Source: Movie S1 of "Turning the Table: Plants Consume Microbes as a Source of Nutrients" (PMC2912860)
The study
The authors add non-pathogenic, non-symbiotic microbes (E. coli or the yeast S. cerevisiae) carrying green fluorescent protein to the roots of intact Arabidopsis and tomato plants, and use microscopy and other assays to examine how roots and microbes interact.

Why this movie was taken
It is a live view of root hairs of Arabidopsis (ecotype Col-0) incubated with E. coli Bl21 expressing GFP. In the standard protocol, plants grown without other microbes on agar plates were incubated with the bacteria for 4 h and the roots washed with water before imaging; the caption does not say whether this exact culture was used. Single panel, confocal laser scanning microscopy: green is GFP fluorescence (488 nm excitation, 505–530 nm detection), apparently overlaid on a transmitted-light image, which has a greenish tint. 10 frames, 519 by 512 pixels. Frame interval, total duration and scale are not stated, and no clock or scale bar is visible.

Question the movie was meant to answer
Where is the green signal relative to the root hairs, and does anything move or change over time?

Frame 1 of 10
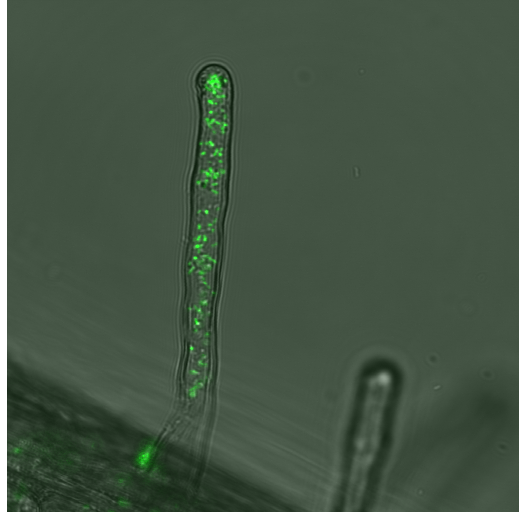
A root hair is a tubular outgrowth of a single epidermal cell that extends at its tip and takes up water and nutrients. Its cellulose wall has nanometre-scale pores, far too small for a bacterium. In a living hair, a thin layer of cytoplasm streams along actin cables around a large vacuole. E. coli is neither a pathogen nor a symbiont of Arabidopsis, so the experiment asks whether its GFP-filled cells stay on the wall or get past it.

In this frame, one sharply focused hair carries many separate GFP-bright dots and short rods within its wall outline, from near the base to a cluster in the dome of the tip. Almost none lie on its outer edge or in the surrounding medium, which argues against a simple surface coat. The particles are about a tenth to a quarter of the hair's width, probably 1–2.5 µm for a typical Arabidopsis hair, which fits E. coli. Plastids and mitochondria are of similar size, but in a plant that makes no GFP they could show only autofluorescence. The neighbouring hair lacks GFP signal, though it is out of focus. More signal lies over the root near the hair's base, on its surface or within it.

A single plane cannot separate cytoplasm, vacuole and the lumen of a dead hair, or fully exclude bacteria above or below it. Movement will help: directed streaming would indicate living cytoplasm, whereas jitter alone would not.

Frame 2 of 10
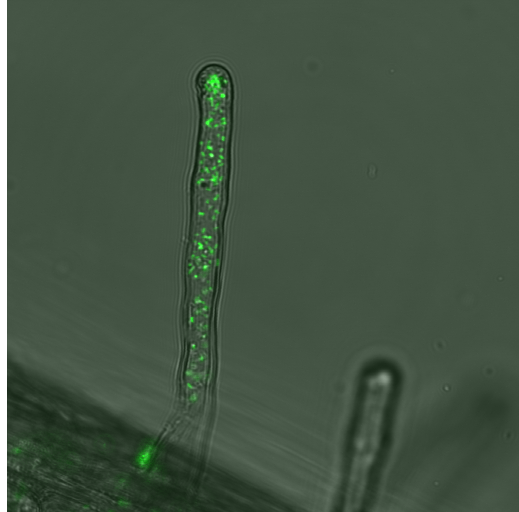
The GFP-bright particles are mobile inside the hair, so most cannot be glued to its wall. Between these two frames the dots and short rods along the shaft have rearranged and turned so much that few can be matched one to one, while the wall outline and the bright patch on the root near the hair's base stay put. Unlabelled particles in the medium all drift the same way across the hair, away from it on one side and toward it on the other, yet the GFP particles show no such shared shift. That suggests the wall shields them from the outside flow and supports an internal position.

The motion is not uniform. The tip cluster keeps almost exactly the same pattern, as if set in a gel or packed together, and a dark body in the upper shaft holds its place. So do two dots above it and a slanted rod at mid-shaft, all beside the same wall, so a few particles are probably held there. This mix of still and moving contents argues against bulk flow along the whole hair. Brownian jostling in a fluid lumen, bacterial swimming and cytoplasmic streaming all remain possible, because the frame interval is unknown and individual paths cannot be followed. The rod shapes still fit E. coli, though not exclusively.

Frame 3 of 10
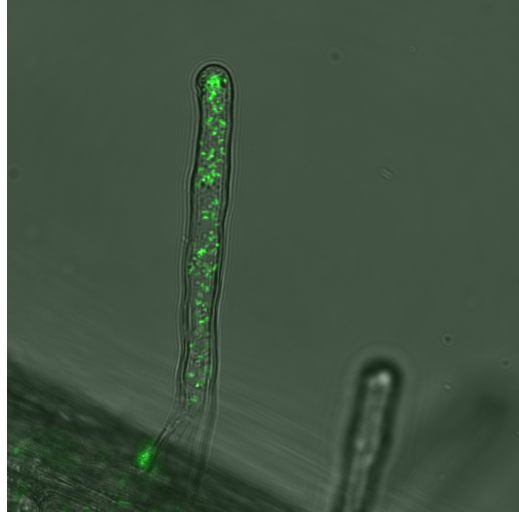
The GFP particles inside the hair keep reshuffling while the larger crowds stay near their places, which favours confined jostling over long-distance transport. Individual dots and rods again change position and angle, yet the crowded stretches at the tip, above the dark body and at mid-shaft persist, as does a sparse stretch below that body. Sustained streaming along actin cables would tend to carry particles in files along the shaft; in fully grown Arabidopsis hairs, mitochondria average about 4 µm per second (PMC2694364). No shift of that kind spans this hair, though widely spaced frames could hide it. Only the crowding just above mid-shaft lies slightly closer to the base. Probably Brownian motion in a fluid or loosely gelled lumen dominates, with weak swimming still possible.

Unlabelled particles in the medium continue drifting across the hair, and one rod-like particle visibly turns, so the contrast with the enclosed GFP population holds up. Some enclosed particles may seem to appear or vanish simply by crossing the thin optical section, so their number cannot show bacterial entry or division. The tip has not measurably extended, leaving the hair's viability unresolved.

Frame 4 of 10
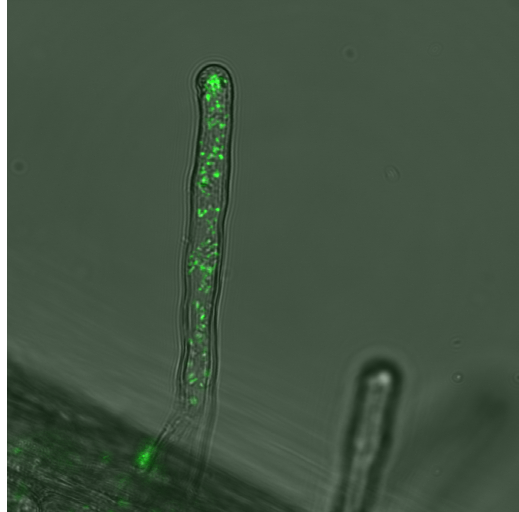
The GFP-bright particles keep mixing without travelling the length of the hair, as expected for small bodies jostling in a confined, fluid space. In the sparse stretch below the dark body, a pair of parallel rods has given way to a small cluster near one wall and a dot near the other, while the tip and mid-shaft crowds persist. The crowding just above mid-shaft again edges toward the base and closes up on the mid-shaft crowd, a slow local spread rather than streaming. The lowest bright particle near the base has hardly moved, so some are probably held by wall, residual cytoplasm or one another.

At mid-shaft, many similar-sized granules show in transmitted light with little or no GFP. They may be bacteria outside the thin fluorescence section, bacteria with little GFP, or plant organelles, so GFP dots probably undercount the contents.

On the hair's other side a particle drifts toward it, in line with a flow of medium across the hair. The enclosed particles do not follow that flow, and the tip has not extended.

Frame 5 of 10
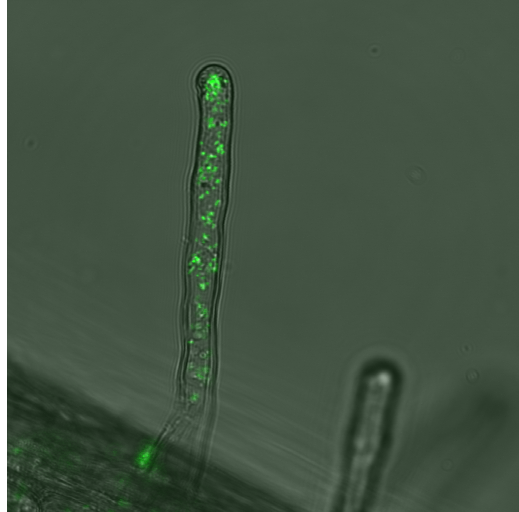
The hair's contents behave as two populations, with loose particles jostling in fluid and a few held at the inner side of the wall. The two dots along one wall above the dark body keep their places, as does the slanted rod beside the same wall at mid-shaft, which even keeps its angle, while most particles between the walls have rearranged. Adhesion to the wall or to a stationary layer of cytoplasm would explain this. Active streaming would usually keep peripheral cytoplasm moving, so held particles hint at stalled cytoplasm, but do not prove the hair is dead.

The stretch below the dark body is filling with GFP particles, to about one and a half times the signal of the first frame once overall fading is allowed for, so its sparseness was not due to a fixed barrier. Within it, the small group and the gap beside it lie about a sixth of a hair width nearer the base, while the crowds above and below stay put. Particles spreading from the neighbouring crowd, or entering the optical section, could do this, so it is not evidence of division or entry. Outside, particles drift by over half a hair width, a shift the enclosed ones do not share.

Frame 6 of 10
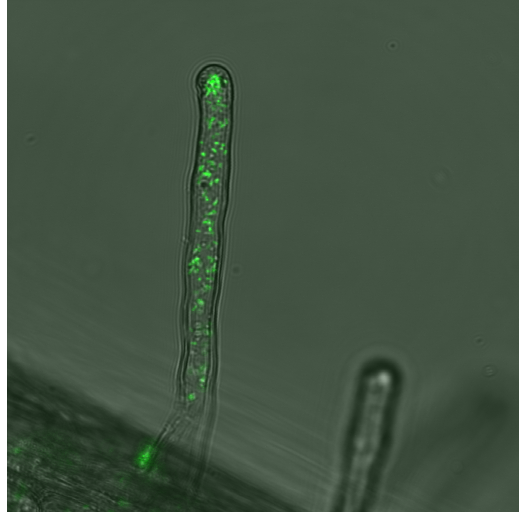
The GFP particles act as separate bodies that cluster loosely and come apart, as expected of individual bacteria in a fluid. Beside the wall above the dark body, opposite the two held dots, a tight clump in the last frame has opened into several distinct dots and short rods at different angles. Brownian motion could do this, perhaps helped by weak swimming. Separation of a clump is not division, and mitochondria or plastids could also disperse, so it supports bacterial identity without proving it.

The two wall-side dots stay put for another interval, and a dot beside the dark body also barely moves, strengthening the case for a tethered subset. The lowest bright particle shifts slightly, so its hold is probably looser.

Outside, particles beyond the hair are carried well away, whereas one near its wall moves less and one on the opposite side hardly moves, so the external flow is uneven. Inside, the loose group below the dark body edges a little nearer the base again, along the hair rather than across it, so the outside flow is unlikely to be pushing it. The crowds above and at mid-shaft show no net shift, and the tip has not extended.

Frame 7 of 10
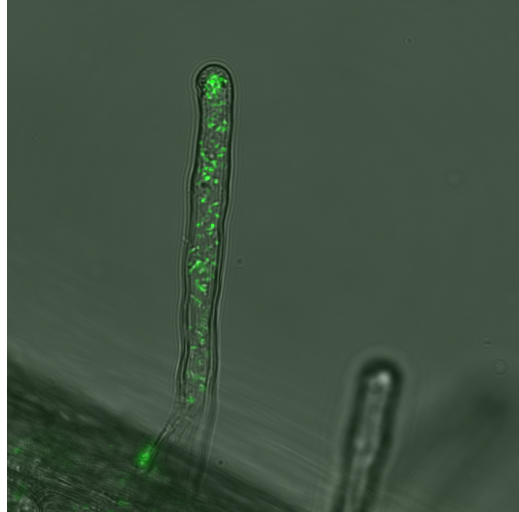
The GFP particles again reshuffle locally while the held subset stays put, so tethering now spans another interval. The two wall-side dots and the dot beside the dark body barely move, and a dot at the opposite wall, above the mid-shaft crowd, also keeps its place. Between these anchors, rods turn and small groups re-form, with no shared shift toward tip or base.

Below mid-shaft, a slanted, narrow streak now appears, about twice as long as most rods. It could be two E. coli end to end, including a pair left joined after division, or one particle moving as the laser scanned. Such a shape fits bacteria better than round plastids, though elongated mitochondria remain possible, and one frame cannot show division.

Outside, particles drift past with smaller shifts close to the hair, as expected where a wall slows nearby fluid, while a GFP-free speck stays attached to its outer surface. The tip still has not extended.

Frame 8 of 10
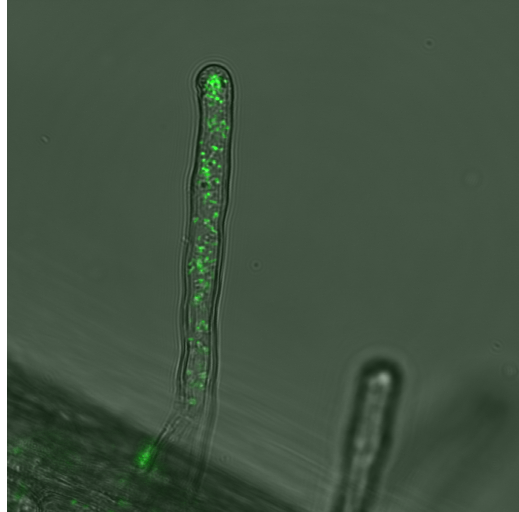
The loose GFP particles keep tumbling in the hair's fluid interior, and last frame's long streak does not persist. Near its place below mid-shaft is a compact spot, so the streak may have been a rod that turned on end, neighbours briefly aligned, or motion during the scan. This weakens its value as a sign of joined bacteria, without excluding E. coli.

The tethered subset holds again: the two wall-side dots above the dark body and the slanted rod at mid-shaft keep their places. The dot beside the dark body barely shifts but looks more curved, as if it pivots on its attachment or another particle has come beside it. Several dots now stand out just below the tip cluster, probably through local loosening or entry into the optical section.

Medium particles drift up to half a hair width across the hair, and the enclosed particles still share no such shift. The tip has not extended, so viability remains open.

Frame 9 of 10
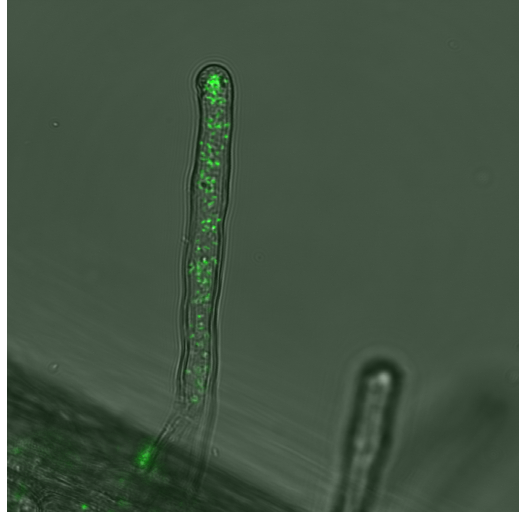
The loose GFP particles keep mixing locally, and the region around the dark body shows how small groups can form without transport along the hair. Several dots and short rods now partly ring that body, where there were fewer before, while the body itself stays put. Chance jostling, brief sticking or entry into the thin optical section could each explain this; the body may be residual cytoplasm or an organelle, but nothing here identifies it. Below mid-shaft, the compact spot gives way to a looser group.

The two wall-side dots and the slanted mid-shaft rod keep their places again. The dot beside the dark body no longer has a clear match, having shifted inward or been replaced, so I would drop it from the firmly tethered set.

Medium particles still drift across the hair, some by more than half its width, without a matching shift inside. The tip has not extended.

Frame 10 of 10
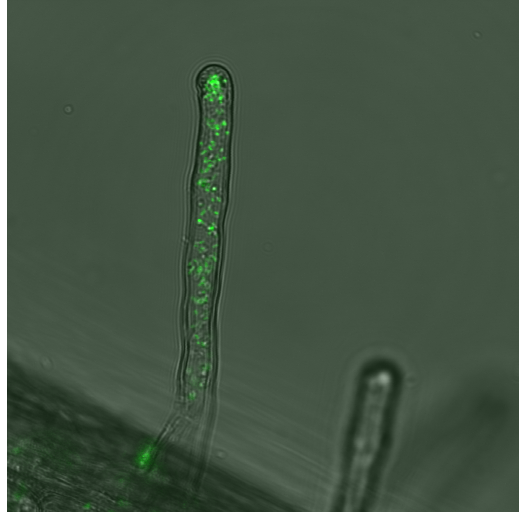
The hair's loose contents regroup once more around a landmark that does not move. The dark body is still in its place in transmitted light, but GFP particles that partly ringed it now crowd beside and over it, so it is harder to see. A separate, fainter ringed body appears about half a hair width closer to the base, perhaps a particle or organelle above or below the focal plane. The interior around the body is therefore fluid, while the body itself is held.

The tethered set holds too. The upper wall-side dot has barely moved and the slanted mid-shaft rod stays put. At the lower dot's place a short, slanted rod now lies, which may be the same particle pivoting on its attachment, or a neighbour beside or replacing it. Outside, particles are still carried across the hair, with no matching shift inside.

Total GFP signal in the hair is now about three quarters of its starting level, and the fixed patch on the root has faded as much. Photobleaching would explain both, so this is not evidence that bacteria are being digested or lost. Across the movie, the GFP signal stays within the hair's outline, apart from the signal over the root, and mixes without visible entry, division, sustained streaming or tip growth. This supports internal, E. coli-like bodies, but leaves their compartment, their entry route and the hair's viability unresolved.

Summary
A root hair is one tubular epidermal cell whose wall normally excludes bacteria. From frame 1, one hair holds many GFP-bright dots and short rods from base to tip, almost none on its outer edge. The frame interval is unknown, so times are frame numbers only.

Through frames 1–10 most shaft particles reposition and turn, while the cluster in the tip dome keeps nearly the same pattern. Medium particles drift across the hair without a matching shift inside, as expected if the wall shields the contents. Brownian motion in a fluid interior probably dominates; weak swimming or streaming between frames cannot be excluded.

Some particles seem held beside one wall: a dot above the dark body and a slanted mid-shaft rod stay from frame 1 to 10, and a second dot stays through frame 9 and then lies as a short rod, perhaps pivoted or replaced. The dark body also stays throughout, partly hidden by GFP particles in frame 10. Below it, the crowding pattern creeps toward the base over frames 1–7 by about a tenth to a sixth of a hair width per frame, and GFP signal there rises. I saw no entry, division or tip growth. Signal in the hair falls by about a quarter, as does the fixed patch on the root, so photobleaching is the likely cause.

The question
The movie answers this partly. GFP signal lies within the outline of the focused hair in every frame, with more over the root near its base, and none is evident in the out-of-focus neighbouring hair. Comparing frames 1, 3, 6, 8 and 10 shows clear movement in the shaft without a net shift of the whole population, while the hair's outline and the dome's contents stay fixed. That contrast with the drifting medium supports an internal position. A single optical plane cannot fully exclude bacteria above or below the hair, or separate cytoplasm, vacuole and dead lumen. Rod shapes fit E. coli but do not prove identity, and no frame shows how the particles got there.

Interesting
1. The tip cluster is almost immobile in all frames, while particles just below it reshuffle. Dense residual cytoplasm, adhesion or packing in the closed dome could hold them. I am confident of the stillness, not the cause. In other hosts, bacteria are reported to leave from elongating hair tips (PMC6164190); none leaves here. Z-stacks with membrane and vacuole markers, plus photobleaching of the cluster, would test whether it is a gel.

2. Sustained streaming and tip growth are not apparent, so this hair may be mature, stalled or dead. In living, fully grown Arabidopsis hairs, mitochondria average about 4 µm per second (PMC2694364), so simple maturity would not explain an absence of streaming. Confidence is low because the sampling is sparse, and the slow local creep below the dark body could be spreading by jostling or weak flow. Fast imaging, a viability dye and an actin marker would help; comparing hairs in focus would show whether GFP-filled hairs are more often dead.

3. Mid-shaft granules visible in transmitted light show little or no GFP (frame 4). They could be organelles, bacteria outside the optical section, or bacteria that have lost GFP. General fading makes bleaching a simpler reason for dimming than death or degradation, which remains speculative. A DNA stain, a bacteria-specific probe, a second stable label and uninoculated hairs would separate these.

